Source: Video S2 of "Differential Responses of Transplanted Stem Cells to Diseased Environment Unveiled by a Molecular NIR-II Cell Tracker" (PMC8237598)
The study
The authors made CelTrac1000, a fluorescent cell tracker (a near-infrared dye, CH-4T, carried by human serum albumin bearing a Tat peptide) that emits around 1,000 nm, and used it to follow transplanted stem cells in living healthy and diseased mice.

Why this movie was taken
It is part of the tracking of cells in the circulation of a healthy mouse. Mouse mesenchymal stem cells (MSCs) were labelled with CelTrac1000 and injected through the tail vein (1 million cells in the Results, 2 million in the Methods). The whole shaved C57BL/6 mouse is filmed in one panel, head up, tail down. Excitation is 808 nm; light above 1,000 nm is collected (label "1000LP, 200ms": long-pass filter and exposure). Display colour appears to run from black through red and yellow to white with rising signal; no colour key is given. Small white dots, some outside the body, are not explained. Acquisition was 4.15 frames per second; playback speed is not stated. No clock or scale bar is visible in the supplied frames.

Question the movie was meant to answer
Where does signal appear in the body after injection, and how does it move and change over time?

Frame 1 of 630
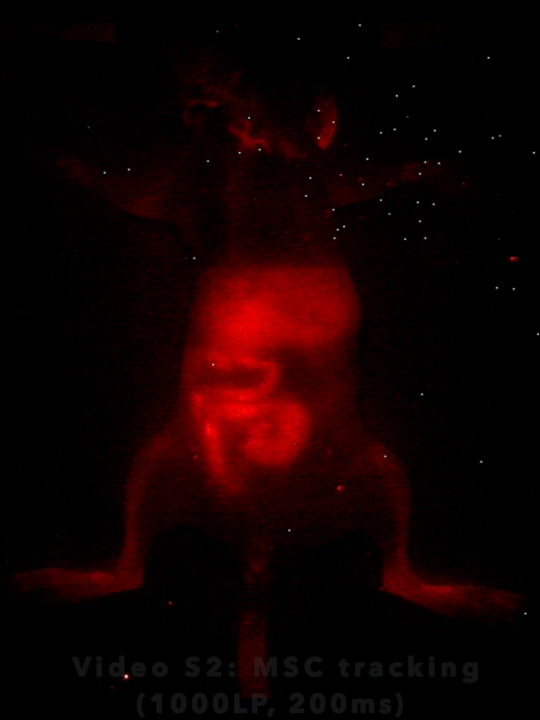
The system is a living mouse's circulation, about to carry labelled mesenchymal stem cells. Cells injected into a tail vein drain through the caudal vena cava to the right heart and are then pumped into the lungs, the first capillary bed on the route. Cultured MSCs are large (often 15 µm or more) and adhesive, and other work shows that many lodge in these narrow capillaries; those that pass reach the left heart and systemic organs, including liver and spleen. The movie can therefore test how quickly cells reach the chest, whether they stay and where they go next. CelTrac1000 reports the dye, so signal follows living cells only while they stay intact and retain it.

For now the chest is nearly dark, so there is no sign of a labelled bolus in the heart or lungs; the mouse is probably at baseline, just before cells arrive. The weak signal comes mainly from the abdomen: a broad upper region, probably liver and stomach, above looped intestine and a rounded, caecum-like pouch. Light from the gut probably comes from chow, whose plant pigments can fluoresce in the near-infrared; the diffuse upper signal could be tissue autofluorescence or leaked excitation. It should not be counted as MSC homing, and later abdominal signal must be judged against it.

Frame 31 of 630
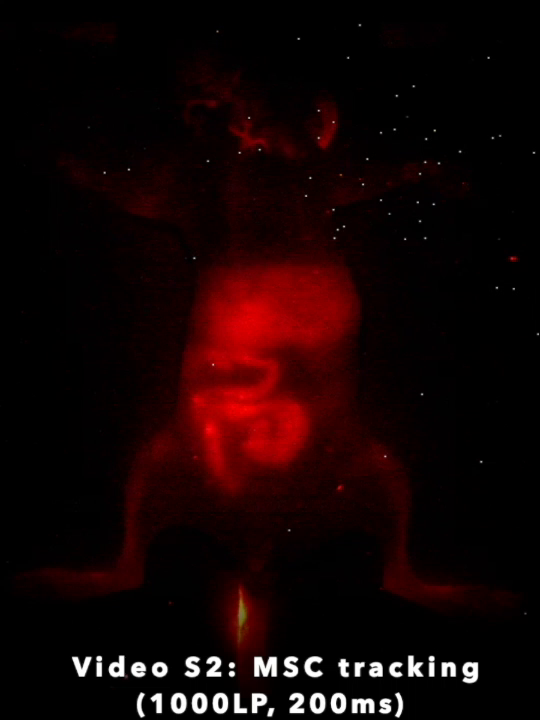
The labelled MSCs are entering the circulation. After a steady baseline, a narrow streak of CelTrac1000 signal appears abruptly near the tail base, already stronger than anything in the abdomen. It runs along one side of the tail and tapers toward the body, as expected if the suspension is filling a lateral tail vein. The surrounding glow is probably light scattered by tail tissue. At this resolution the streak is a dense column of many cells, perhaps with some free dye, and individual MSCs cannot be made out.

The chest remains dark and the liver and gut pattern is unchanged, so the bolus has not visibly reached the heart or lungs. This supports reading the abdominal light as background present before injection. The general dimming of limbs and tail before the streak is probably a display change rather than reduced blood flow. Fluid leaking around the vein could look similar, but it should linger, whereas blood flow should carry intravascular cells onward.

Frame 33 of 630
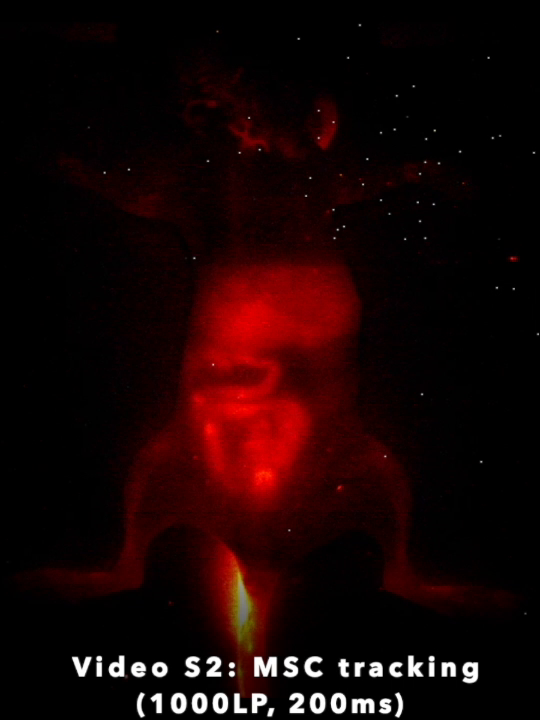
The labelled MSC suspension is filling more of the tail vein and spreading into the trunk. The CelTrac1000 streak has become brighter and wider and now reaches the tail root, with scattered light outlining the nearby groin. A separate bright patch has appeared in the caudal abdomen. This is probably the first part of the bolus in the pelvic veins or the start of the caudal vena cava, with thicker overlying tissue hiding the stretch in between. The chest stays dark, so arrival at the heart or lungs is not yet visible.

Gut contents moving into view could also make a patch, but the upper bowel and the limbs keep their outlines, and the lower gut looks fuller only where the new light spreads. Added signal fits better than moved gut. Urinary excretion of dye into the bladder is unlikely this soon, before the bolus has visibly circulated. With a single step seen so far, I would not calculate flow speed. If the patch is venous, its signal should move toward the chest.

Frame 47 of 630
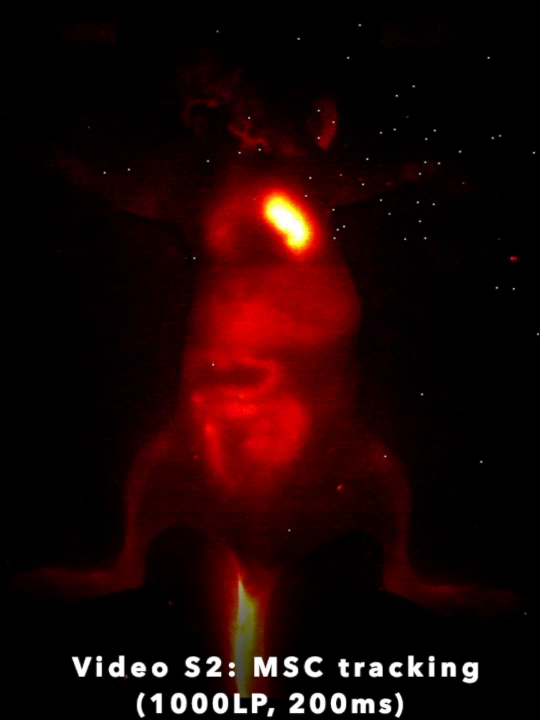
The circulation carries the labelled suspension up through the abdomen and into the chest. The caudal abdominal patch dims from its first peak while light rises behind the caecum-like pouch and then below the liver. About four movie frames after that the chest goes from dark to bright. This headward order fits the caudal vena cava, seen through gaps between gut loops, and makes shifted gut contents unlikely. Camera images appear to repeat for two or three movie frames here, so at 4.15 images per second the run from pelvis to chest takes only about a second.

In the chest, CelTrac1000 first appears as two arcs around a darker centre, as expected if the right heart has pumped cells into both lungs with the heart between them. The arc on the mouse's left then brightens into a dense, tilted oblong, while the right one stays faint. The bolus may have streamed unevenly between the pulmonary arteries, although the oblong could be the filled heart. Blood in a heart chamber should clear quickly, whereas cells lodged in lung capillaries should stay.

The liver region remains near baseline, giving no sign of cells arriving there. The tail vein stays bright, so injection is probably continuing, or some suspension remains in or around the vein.

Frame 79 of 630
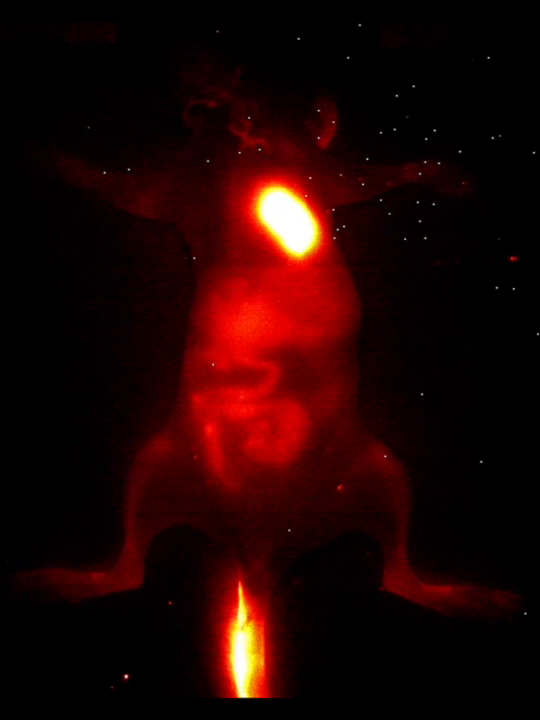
The labelled MSCs are being held in the chest. The CelTrac1000 patch grows quickly at first, then nearly levels off and stays in the same place. Camera images appear to repeat for two or three movie frames here, so at 4.15 images per second this spans about 3 seconds. That is still many mouse heartbeats, probably 20 or so, and too long for a bolus simply passing through a heart chamber. It favours cells wedged in lung capillaries, mainly in one lung. Some of the apparent growth is scattered light around a saturated core, so cell number cannot be read from its area.

The opposite crescent fades, so it was probably largely blood-borne signal in transit rather than many cells lodged in the other lung. Signal at the tail root narrows, suggesting that delivery is slowing while some suspension remains in or around the vein. The tail's late brightening coincides with the caption lifting off and is not a second injection.

The liver region becomes slightly brighter, perhaps from cells or free dye getting past the lungs, but the rise is too small to call homing.

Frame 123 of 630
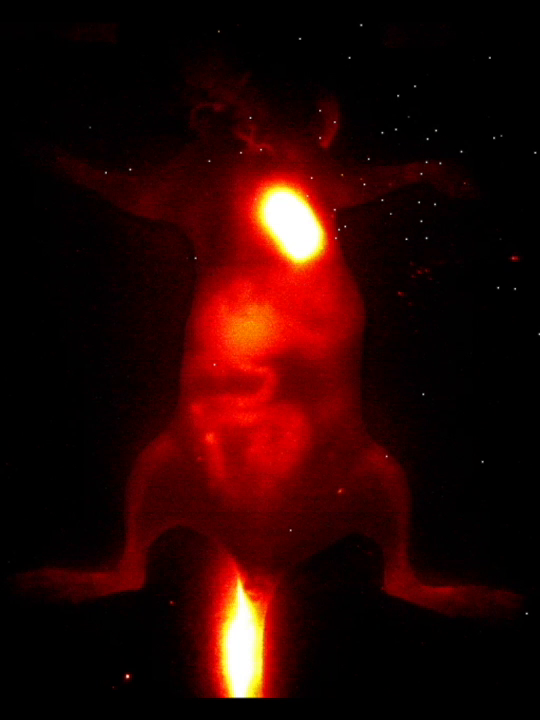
Fresh pulses of labelled suspension are now leaving the tail vein, and the liver is probably receiving CelTrac1000 that has got past the lungs. Signal at the tail root surges twice and begins a third surge at the end. Each complete surge brightens the caudal abdomen at once, then the area behind the caecum-like pouch, then the area below the liver, within about four movie frames. This ordered spread fits boluses ascending the caudal vena cava. It explains why the pouch seems to change outline back and forth, and it shows that my earlier reading of slowing delivery was premature. Repeated pushes on the plunger are the simplest cause.

Signal rises gradually in the upper abdomen, most strongly in a central patch toward the mouse's right, while the gut shows only passing rises. The patch is set apart from the chest by dimmer tissue, so light scattered from the chest is an unlikely source. The carriers could be MSCs that squeezed through lung capillaries, or free dye-albumin and cell debris, which liver sinusoids readily take up in other studies; this movie cannot separate them.

The chest patch holds its place and its saturated area grows by about a fifth, as expected if further cells are trapped in lung capillaries. It shows no visible loss, although saturation could hide a small one.

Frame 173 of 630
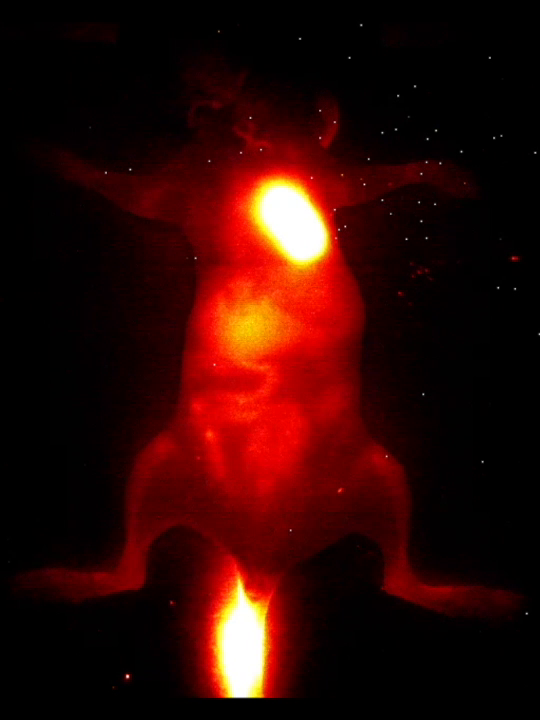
Pulses keep running from the tail to the chest, and the liver keeps accumulating CelTrac1000. Several surges at the tail root are each followed within a few movie frames by light in the caudal abdomen, behind the caecum-like pouch and below the liver. The pouch therefore appears to swell and recover because labelled blood passes behind it, probably in the caudal vena cava, rather than because the gut moves. The chest patch grows in place by about 30%, as expected if each pulse adds cells to those already trapped, though scattered light enlarges it too.

The central hepatic patch brightens steadily and spreads within the upper abdomen without fading between breaths, as expected if liver sinusoids retain what reaches them. Intact MSCs, cell debris and free dye-albumin remain indistinguishable as carriers. The lungs show no visible emptying, so the liver is probably filling from a fraction that passes them.

The limbs, including the hind paws far from the bright organs, brighten by roughly 10-20%. This suggests that some dye now circulates through the whole body. A faint oval also emerges in the left flank beside the bowel. Spleen or kidney taking up circulating dye could produce it, but it is still too weak to identify.

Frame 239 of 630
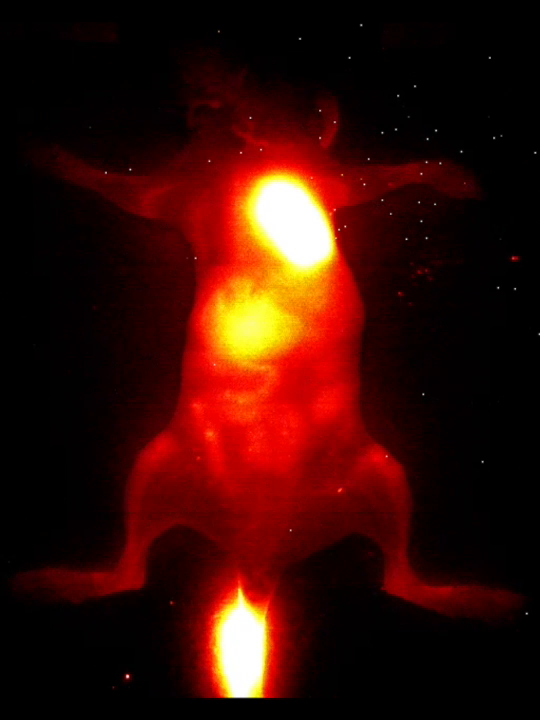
The liver continues to accumulate CelTrac1000, now brightening well beyond its pre-injection background. The central hepatic signal strengthens through the interval and broadens toward the mouse's left, while its notched upper edge becomes clearer, perhaps from liver lobes or overlying ribs. Such steady retention fits sinusoidal capture, but the carriers could still be intact MSCs, debris or free dye-albumin.

The tail vein supplies three more pulses, each brightening the pelvis and then the midabdomen below the liver. After the last, the thin signal leading into the trunk shortens and dims while the tail core stays saturated. Less suspension is then probably entering, with a remainder held in or around the vein.

The chest load stays put and its saturated area grows by about 40%, so the lungs show no net emptying, although scattered light contributes to that growth. Tissue between chest and liver on the mouse's left also brightens. It may be caudal lung or left liver, but scattered light from both bright sources could fill this gap, so it is not evidence of cells crossing directly.

The left-flank oval becomes distinct and stays put as the pulses pass, so an organ is probably retaining dye there. Spleen and left kidney are both plausible. The limbs also gain modestly, consistent with dye circulating systemically.

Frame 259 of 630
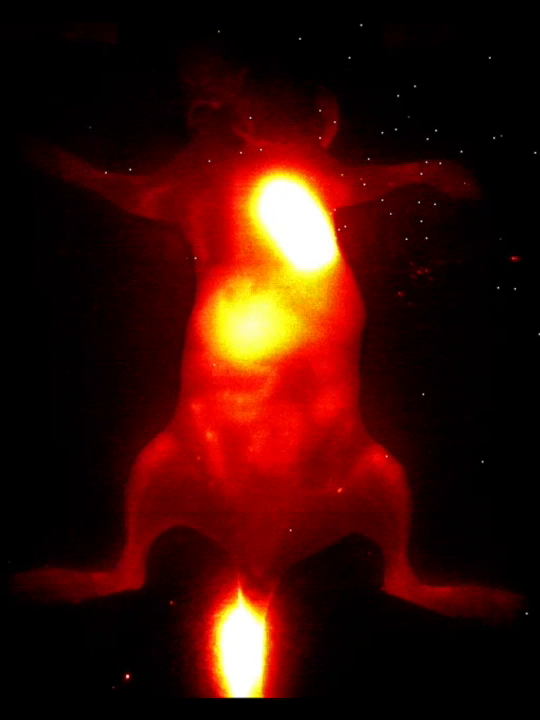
The liver keeps gaining CelTrac1000, but slowly. Its central core ends slightly paler and wider toward the mouse's left, yet more than half of that difference appears only in the last frame; before it, the rise is gradual and only about 4%. In that last frame the chest patch also stretches toward the abdomen, so the mouse is probably taking a breath: the diaphragm shifts the lungs and liver and changes how much tissue covers them. The true increase in liver dye over this interval is therefore small, and the carriers are still unidentified.

The chest load keeps its size and place until that breath, without visible shrinkage. Moving with breathing is what cells wedged in lung tissue should do, so this modestly supports pulmonary trapping, although the heart would be displaced too.

The tail-root signal stays saturated and nearly unchanged, as if remaining suspension is held there. The left-flank oval persists, while the limbs and bowel show little further gain, so with no new pulse there is no sign of wider redistribution.

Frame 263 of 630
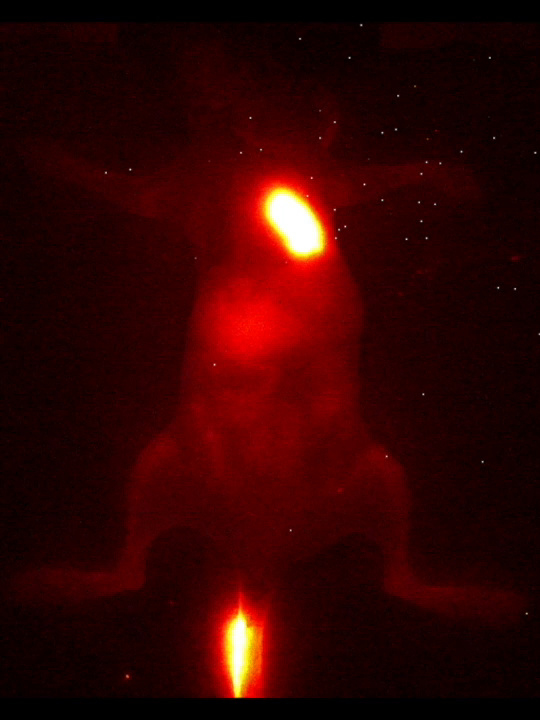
The labelled MSCs and the mouse's organs probably did not change over this moment. Bowel, liver, chest and tail lose signal together within at most three frames, while the area outside the body becomes slightly lighter. No blood flow, cell loss or dye clearance would do that, so the collection filter, exposure, illumination or display scaling must have changed; the liver's drop is not loss of CelTrac1000.

The new range does show the distribution better. The chest core stays saturated and keeps its centre but is much narrower, so its earlier width included much scattered light. The liver is far dimmer than the chest, supporting retention of most delivered signal there. The compact, tilted shape could suit either left lung or heart; persistence still favours lung capillaries, though the one-sidedness remains unexplained.

The tail signal resolves into a thin streak, probably the injected vein, beside a weaker band that may be leaked suspension or scattered light. Later intensities need a new baseline.

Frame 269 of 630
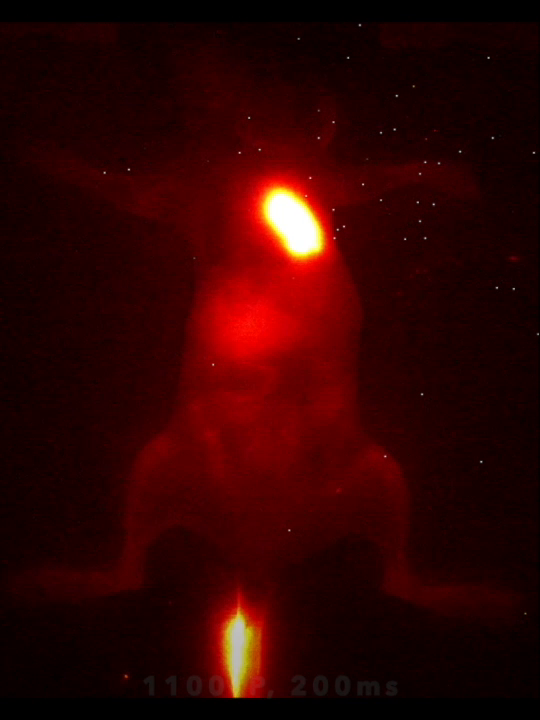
The mouse's labelled cells show no real redistribution here: the chest load keeps its shape, the central liver signal persists, and the thin streak in the tail vein stays put. The slight dulling of the tail comes with the fading-in caption, so it is not suspension draining into the trunk.

That caption, partly hidden by the tail, appears to read 1100LP, 200ms. With exposure still 200 ms, the earlier loss of signal was probably a switch to collecting only CelTrac1000's longer-wavelength tail. Tissue scatters these wavelengths less, which may help the tail vein and chest patch look sharper, though lower brightness also narrows a saturated core.

The liver still stands out from limbs and bowel, consistent with retained dye, but this band has no pre-injection reference for subtracting background. Recording may also have paused at the switch, so the time since the previous segment is unknown.

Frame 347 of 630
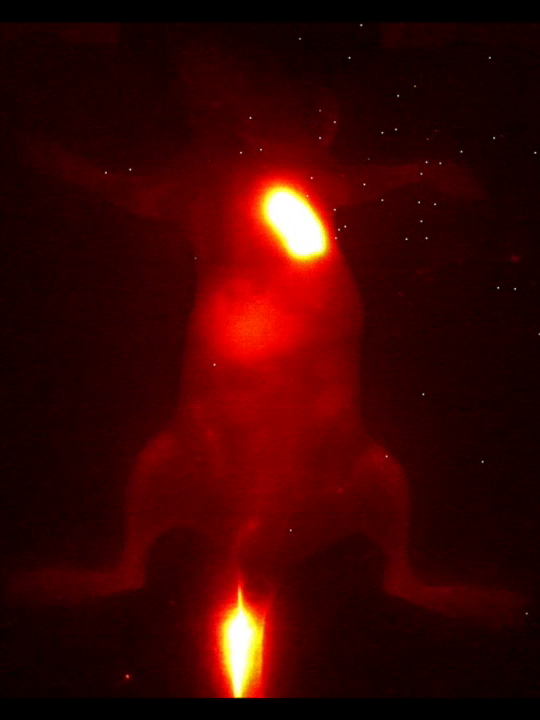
The tail vein is again passing labelled suspension into the trunk. A faint patch of CelTrac1000 appears at the base of the pelvis, fades, then returns as a curved streak that nearly joins the thin tip of the tail-vein signal and waxes and wanes. With the hind limbs still, this fits small pulses draining from the tail into the pelvic veins, perhaps as the plunger is pressed or held-back suspension is released. Leaked dye should linger rather than come and go, though slight movement of the tail root could also vary the signal. My earlier reading that delivery was waning was therefore premature.

The chest patch ends slightly larger in the same place, consistent with newly arriving cells being trapped there, and the liver and lower abdomen brighten slightly. These gains are small, and whether the liver's carriers are cells or free dye remains open. Much of the tail's final brightening comes from the caption lifting, so it cannot measure how much was injected.

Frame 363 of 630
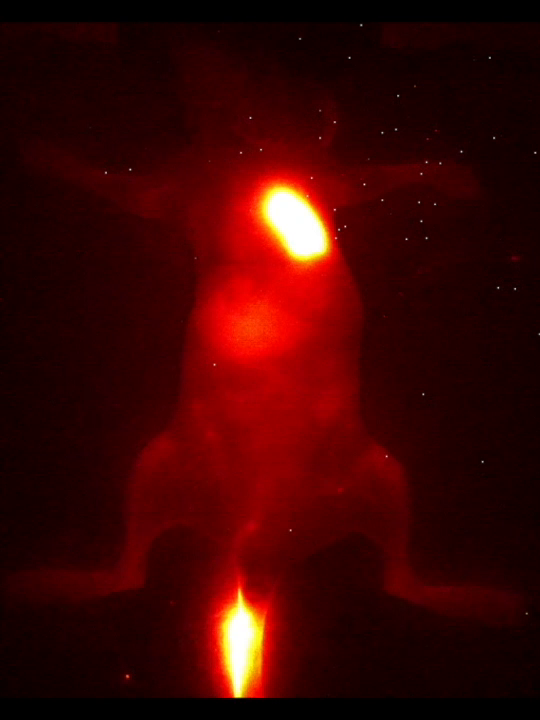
The mouse has settled into a slow, near-steady state: the lungs probably hold most of the delivered MSCs while the liver gains only a little CelTrac1000. The chest patch keeps its shape and position, apart from a slight, brief stretch toward the abdomen that coincides with a broader liver signal and then reverses. This is probably a breath, so that part of the liver's change is not new uptake. Between breaths the liver ends only marginally brighter, its notched upper edge still visible, consistent with retention of dye whose carriers remain unknown.

The pelvic streak stays visible throughout and ends slightly thinner, with a small spot at its head end. Its persistence suggests a trickle still draining from the tail, or suspension lingering along the vein wall, and makes discrete pulses less certain than I suggested last time. The midabdomen below the liver brightens by about a tenth, which favours a trickle moving on toward the chest. The limbs change very little, so there is no sign of many cells being released from the lungs into the wider circulation.

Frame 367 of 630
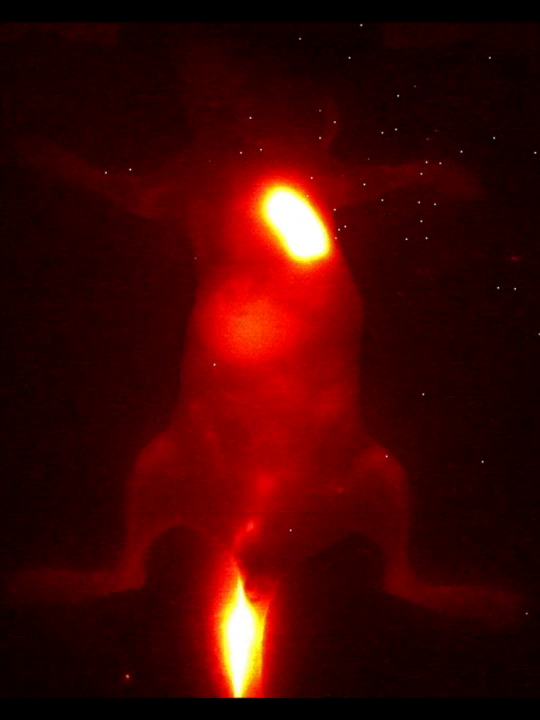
A fresh pulse of labelled suspension is moving from the tail vein into the pelvic veins. The tip of the tail-vein signal first edges toward the trunk. Within the next three frames the pelvic streak brightens and joins it, and a second, softer patch of CelTrac1000 emerges farther headward near the midline. This lengthening path probably follows a pelvic vein toward the caudal vena cava, with the blur and the dim gap reflecting deeper tissue. Dye in the bladder could also make a midline patch, but its rise together with the streak favours blood. MSCs and free dye remain indistinguishable. The renewed surge restores the pulsed-delivery reading that I weakened last time.

The chest patch stretches toward the abdomen and then largely recoils, while the liver changes briefly with it, as in a breath. The surge starts in the same moment as that breath, so changes in venous return might have helped it, but one coincidence cannot show this. No added lung or liver load can yet be credited to this pulse.

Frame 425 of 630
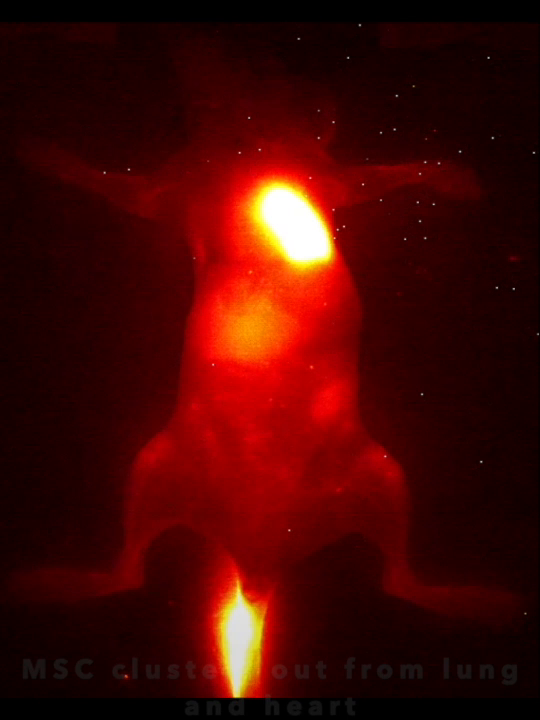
The pulse ascends from the pelvic veins, and the chest and liver then gain CelTrac1000. The streak and midline patch peak early and fade, a patch below the liver follows a few frames later, and the right side of the chest then brightens and partly falls back. That order fits caudal vena cava, right heart and lungs, and rules against bladder dye. The main chest patch later widens and stays wider, as expected if newly delivered MSCs lodge in the lungs, and the central liver brightens progressively.

The oval in the left flank, already faintly visible before the filter change, strengthens and persists. Spleen is a plausible site because it filters blood, but left kidney could look similar.

By the end, small points appear over the abdomen that were absent earlier, unlike the fixed dots. One above the left-flank oval creeps toward the tail along a narrow path over the last few frames, as a cluster would in a small superficial vessel. The emerging caption, apparently "MSC clusters out from lung and heart", gives the authors' view. Here I see no path from the chest and no chest loss. The limbs brighten slightly too, so some dye is probably circulating systemically.

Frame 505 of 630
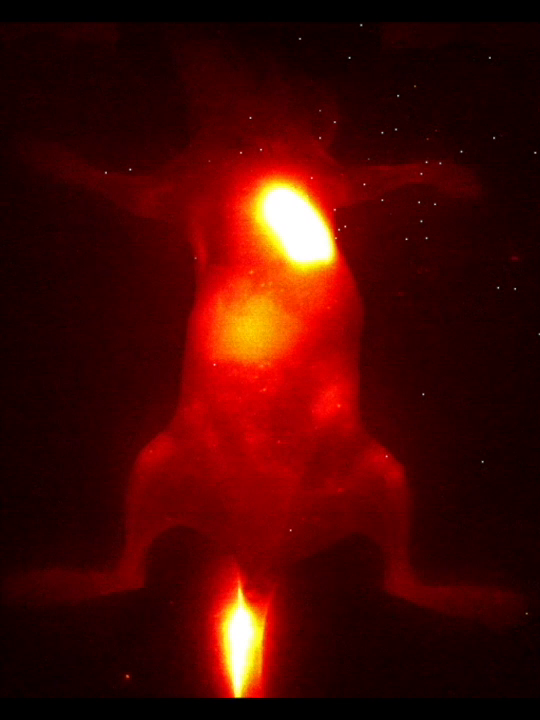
Small packets of CelTrac1000 are moving through superficial vessels, probably MSC clusters that passed the lungs and were pumped out by the left heart. The point in the left flank creeps toward the tail, dims and pauses, and then it or a follower continues along the same line. It turns toward the left-flank oval and comes to rest against it. Its route spans roughly a tenth of the mouse's body length. Other points travel short paths in the mid-abdomen, some toward the tail and one toward the head, and then stop. Because the directions differ, body movement cannot explain them. Creeping, pausing and stopping fit clusters squeezing through small vessels until they lodge. One point appears over the hip early and holds its place.

No comparable moving points appear outside the body. Such sharp points must lie near the surface, because deep tissue would blur them. Dye aggregates carried in blood could look the same, and the route out of the chest is not seen.

The liver ends brighter and the left-flank oval persists, consistent with retention. The chest load stretches toward the abdomen and recoils several times, as in repeated breaths, without net shrinkage, so any escaping fraction is small or hidden by saturation. The tail core ends slightly narrower with no pelvic streak returning, so delivery has slowed.

